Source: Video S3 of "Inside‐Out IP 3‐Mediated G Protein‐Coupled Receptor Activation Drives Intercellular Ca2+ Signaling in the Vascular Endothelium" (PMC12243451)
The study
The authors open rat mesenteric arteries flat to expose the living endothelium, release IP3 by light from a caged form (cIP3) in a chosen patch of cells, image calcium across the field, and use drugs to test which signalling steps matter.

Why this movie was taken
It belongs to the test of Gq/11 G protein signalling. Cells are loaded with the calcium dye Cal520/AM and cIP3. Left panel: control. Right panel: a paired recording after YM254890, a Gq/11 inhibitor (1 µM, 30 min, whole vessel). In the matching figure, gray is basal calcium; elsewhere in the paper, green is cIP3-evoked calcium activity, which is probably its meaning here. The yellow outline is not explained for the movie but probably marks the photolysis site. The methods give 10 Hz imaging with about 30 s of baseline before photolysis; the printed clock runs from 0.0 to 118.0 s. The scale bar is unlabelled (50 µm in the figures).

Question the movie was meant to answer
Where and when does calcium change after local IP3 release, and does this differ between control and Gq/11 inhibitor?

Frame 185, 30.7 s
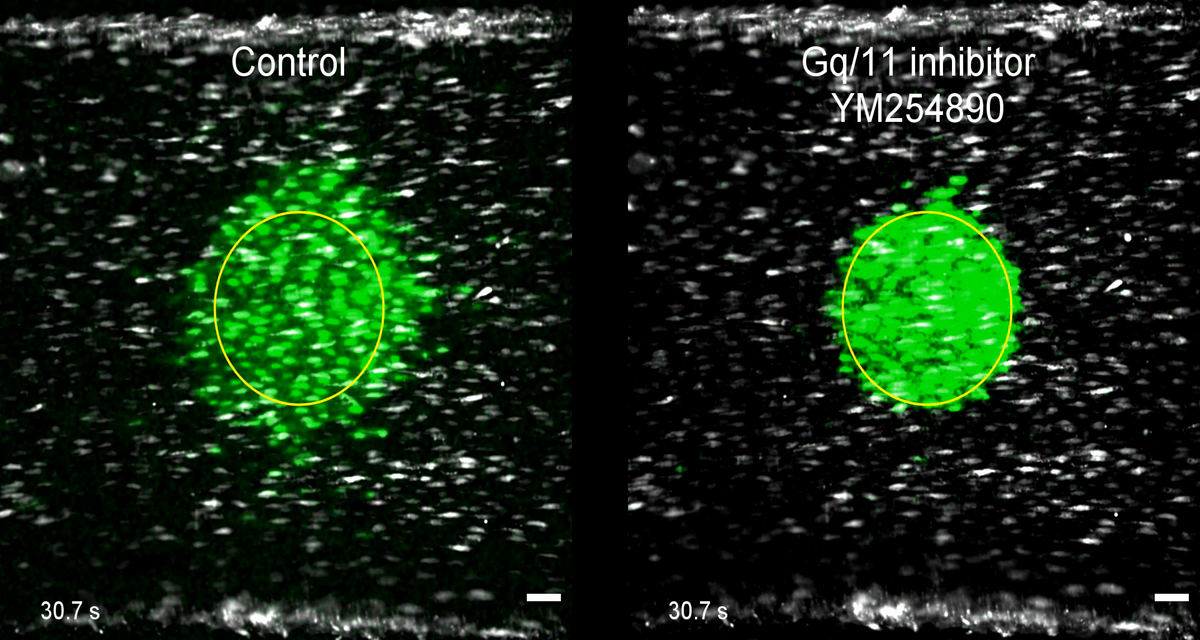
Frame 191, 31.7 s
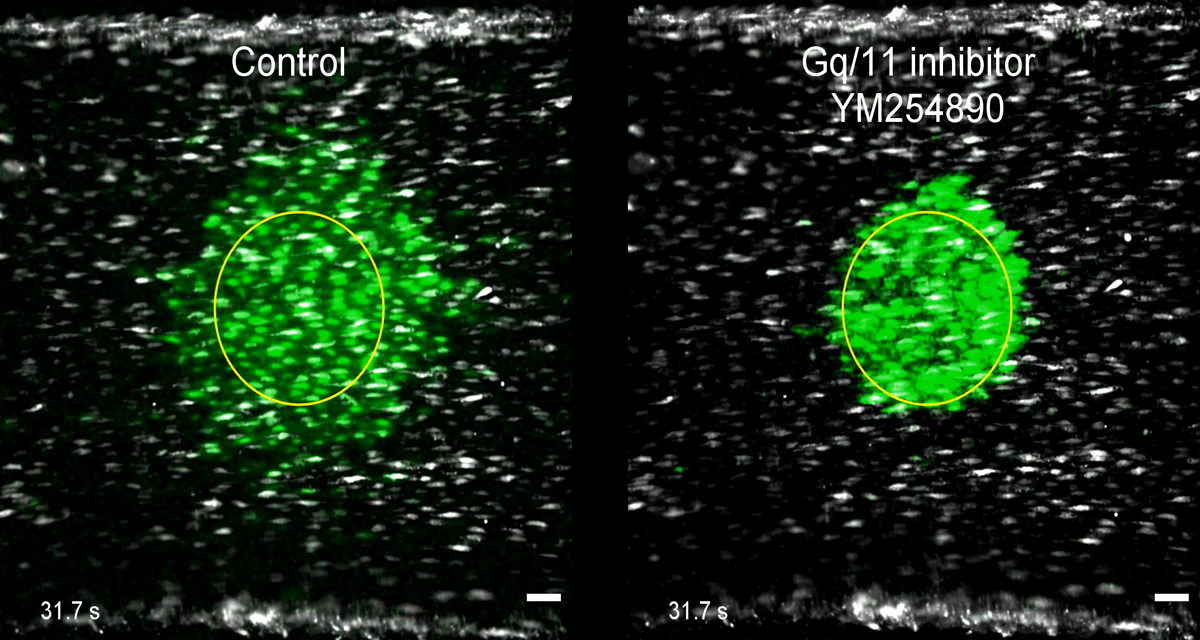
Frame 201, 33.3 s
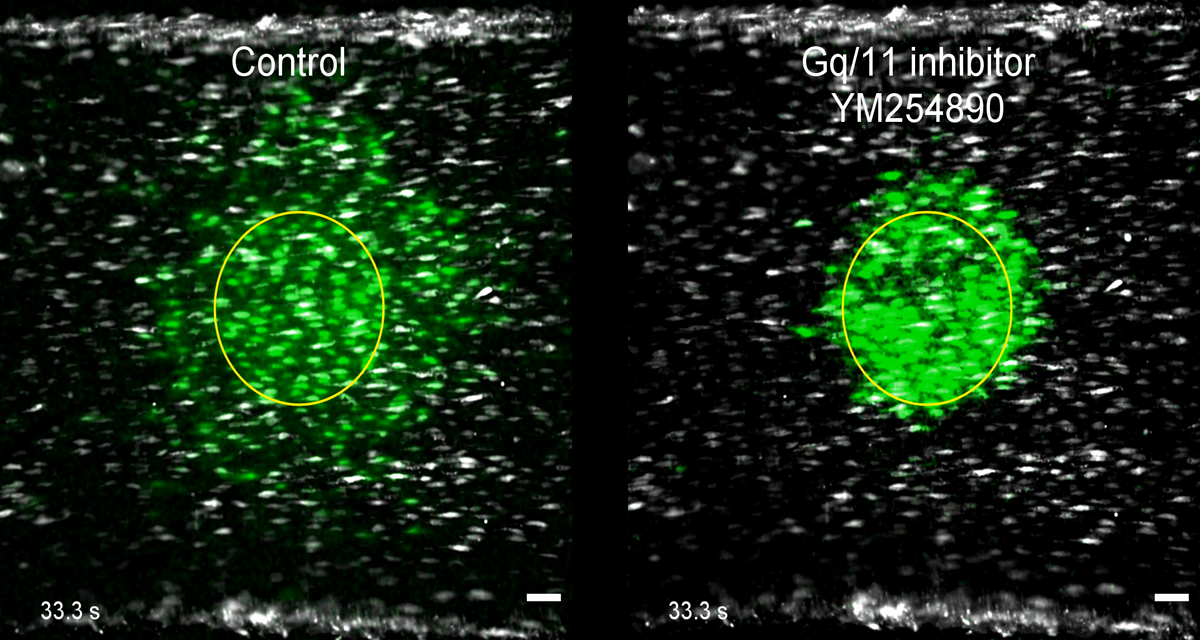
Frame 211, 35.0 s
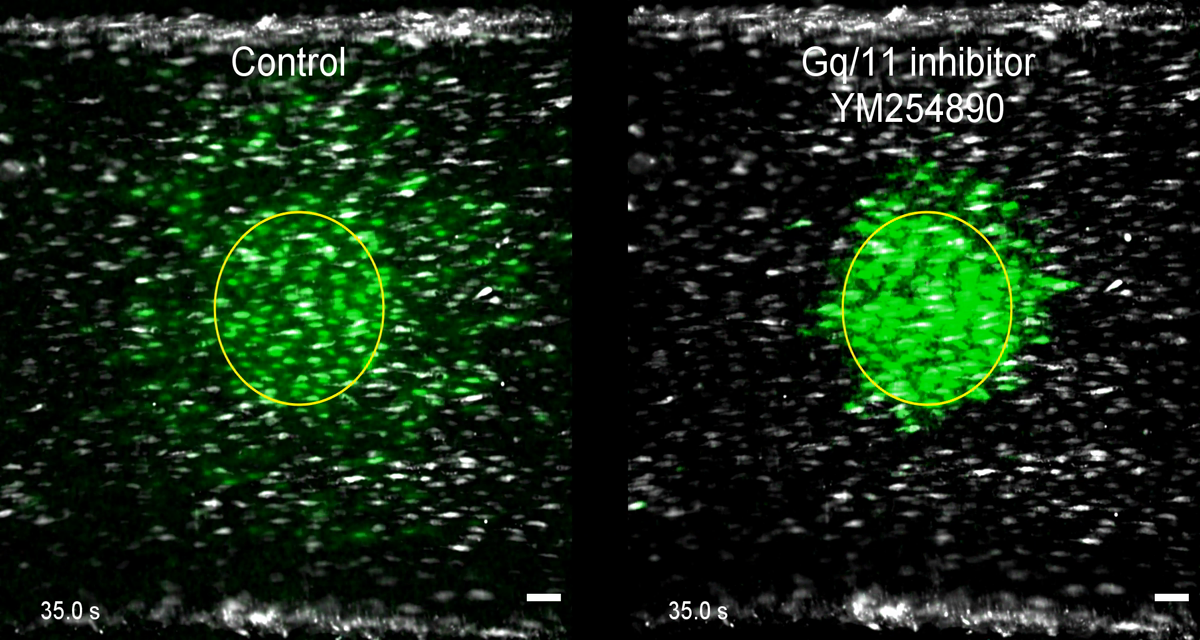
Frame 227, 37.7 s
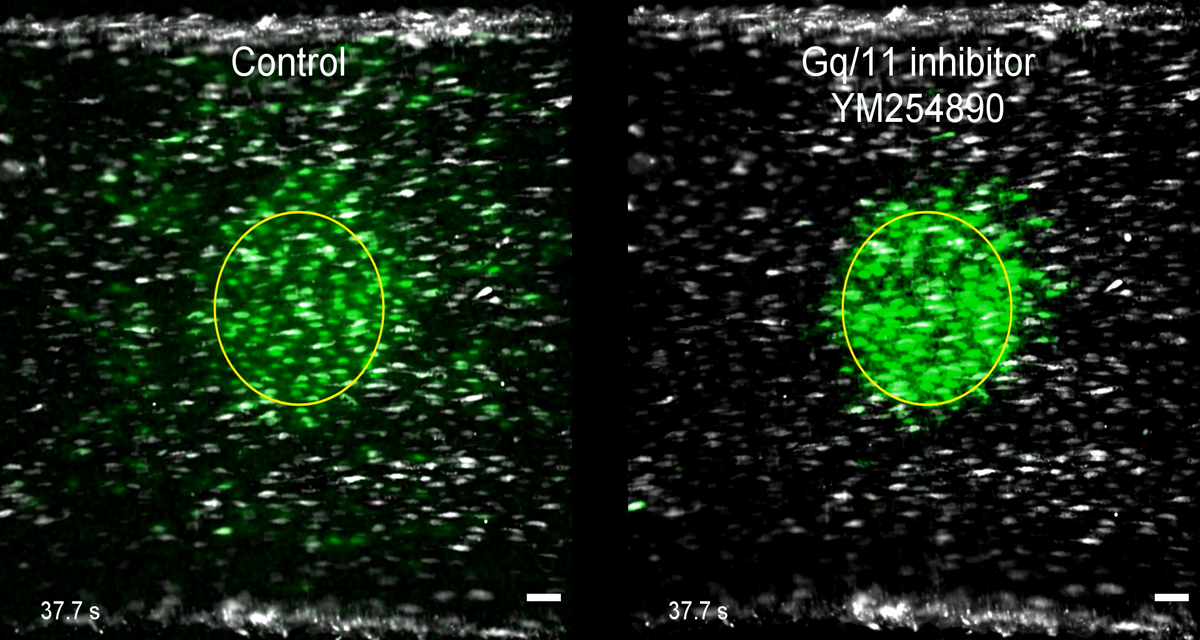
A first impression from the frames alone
One site outside the target flares repeatedly with Gq/11 inhibited. The frames show activity ahead of the patch edge at this spot by 30.3-31.7 s. In the sampled frames the same place lights again at 40.3, 50.7 and 64.0 s, with weaker traces between, while most cells around it are quiet. The later flares recruit no wave. This looks like a hotspot repeatedly driven near threshold. It may be a cell with sensitive IP3 receptors or unusually good gap-junction coupling to the patch, so a small IP3 leak makes it oscillate with Gq/11 inhibited. Incomplete block is possible. The sampling is too sparse to call it periodic.

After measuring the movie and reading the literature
Border cell keeps flashing with Gq/11 blocked
With Gq/11 blocked, one artery-lining cell about 53 µm outside the IP3-release spot fires four slowing calcium pulses and stops, but about a third of the responding sites outside the spot also fire three or more times, and the same cell fires more often in the untreated recording.

The cause of these flares cannot be tested here: no movie combines Gq/11 inhibition with a gap-junction blocker, a second trial or a measure of IP3. What follows is one vessel.

Releasing IP3 in a patch of artery endothelium normally sends a calcium wave far beyond it. With Gq/11 blocked the wave stops just outside. The first reader saw one place beyond the edge flaring repeatedly.

That is real. One cell 53 µm outside the outline is silent for the 30 s baseline, fires at 31, 40, 50 and 64 s, then goes quiet. The count of four holds at every threshold tried. The 30.3 s activity belongs to nearer cells; this cell follows at 30.7 s.

It is not unique. Of 68 variable sites outside the outline, 22 gave three or more peaks; a second detection gave 23 of 72, and 39 to 13 of 72 as the threshold was raised. Repeat sites thin out with distance but do not vanish: 2 of 8 at 90-150 µm, 0 of 6 beyond. Far segmented cells were nearly silent (2 events in 245 cells). Registered locally at correlation 0.95-0.96, the same cell fires 11 times in control, though there it lies nearer the target (41 µm). Trains of the same shape occur in S1 and S2 controls.

Some evidence favours the hotspot idea. The cell was first of 14 in its distance band, and at the strictest threshold the only repeater of 13 there. Three of six neighbours are partly synchronous with it, so it may not be independent. In control its onset was not the earliest.

The best account is an ordinary IP3-driven oscillator near the patch edge, slowing as IP3 declines; the decline is inferred. Passage between cells, residual Gq/11 activity and stray light remain as sources. The order of onsets makes stray light less likely, and Gap27 was tested only without YM254890.

The source paper already plots such a cell: Figure 4Ai shows a border trace with about three peaks under YM254890. The matching FR900359 trace shows only one. Searched text does not discuss oscillation. Early responders ahead of the front were reported before (PMC9170162).

One weak lead remains: the first interval was longer with inhibitor in 39 of 49 sites at the lowest threshold, but 20 of 32, not significant, at the highest.

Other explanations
Sources 2-4 may combine, so figures are not exclusive.
1. Special hotspot (sensitive receptors or strong coupling): 25% as a contributor. For: first of 14 and strongest repeater in its band. Against: 22 of 68 sites repeat; in control it fires at 30.3 s, when others in its band had already fired at 30.0 s. A repeat trial is needed and does not exist.
2. Incomplete Gq/11 block: 35% as IP3 source. For: a few cells still respond to ACh in Figure 4Aii. Against: ACh response almost abolished. Not tested in this movie.
3. IP3 passage through gap junctions: 40% as IP3 source. For: inhibitor onset lags control by a median 2.0 s at 60 sites, spread outward, partial synchrony with neighbours. Against: Gap27 did not change control propagation. Gap27 plus YM254890 was not done.
4. Stray photolysis light: 20%. Against: it fires 0.7 s after the patch and 0.3 s after nearer cells. Light spread not measured.
5. Spontaneous firing: under 3%. Only 1 pre-flash event among 464 gray-segmented inhibitor cells outside the outline.
6. Drift or display artefact: under 2%. Static gray layer, cell-shaped flare, neighbours with different timing.

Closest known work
PMC12243451 (source, opened in part): nearest. Figure 4Ai plots a repeatedly firing border cell under YM254890. What is left as new is only the count of such sites and the same-cell comparison with control.
PMC9170162 (opened, passages): caged IP3 in the same tissue, some cells responding far ahead of the front; no Gq/11 inhibitor, no repeat flaring in the passages read.
PMC9328419 (opened, passages): caged-IP3 waves with gap-junction blockers acting on release; no Gq/11 inhibition.
PMC4836367 and PMC5226819 (search abstracts only): sensitive endothelial clusters; a coupling model.
Intervals lengthening as IP3 falls is established knowledge; no paper was opened for it.

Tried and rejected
My first report said the neighbours were not phase-locked, judged by eye; correlation shows partial synchrony with three of six, so that claim is withdrawn. Its paired test used a lower peak threshold in the second panel, which biased intervals; redone with equal thresholds. A first control position without vertical shift hit the wrong cell. Local registration of 0.54 was lowered by the outline; masking it and using a smaller window gave 0.95-0.96. One event map ran out of memory. Gray segmentation missed dim responders. Searches for border oscillation with Gq/11 blocked after caged IP3 found no direct match.

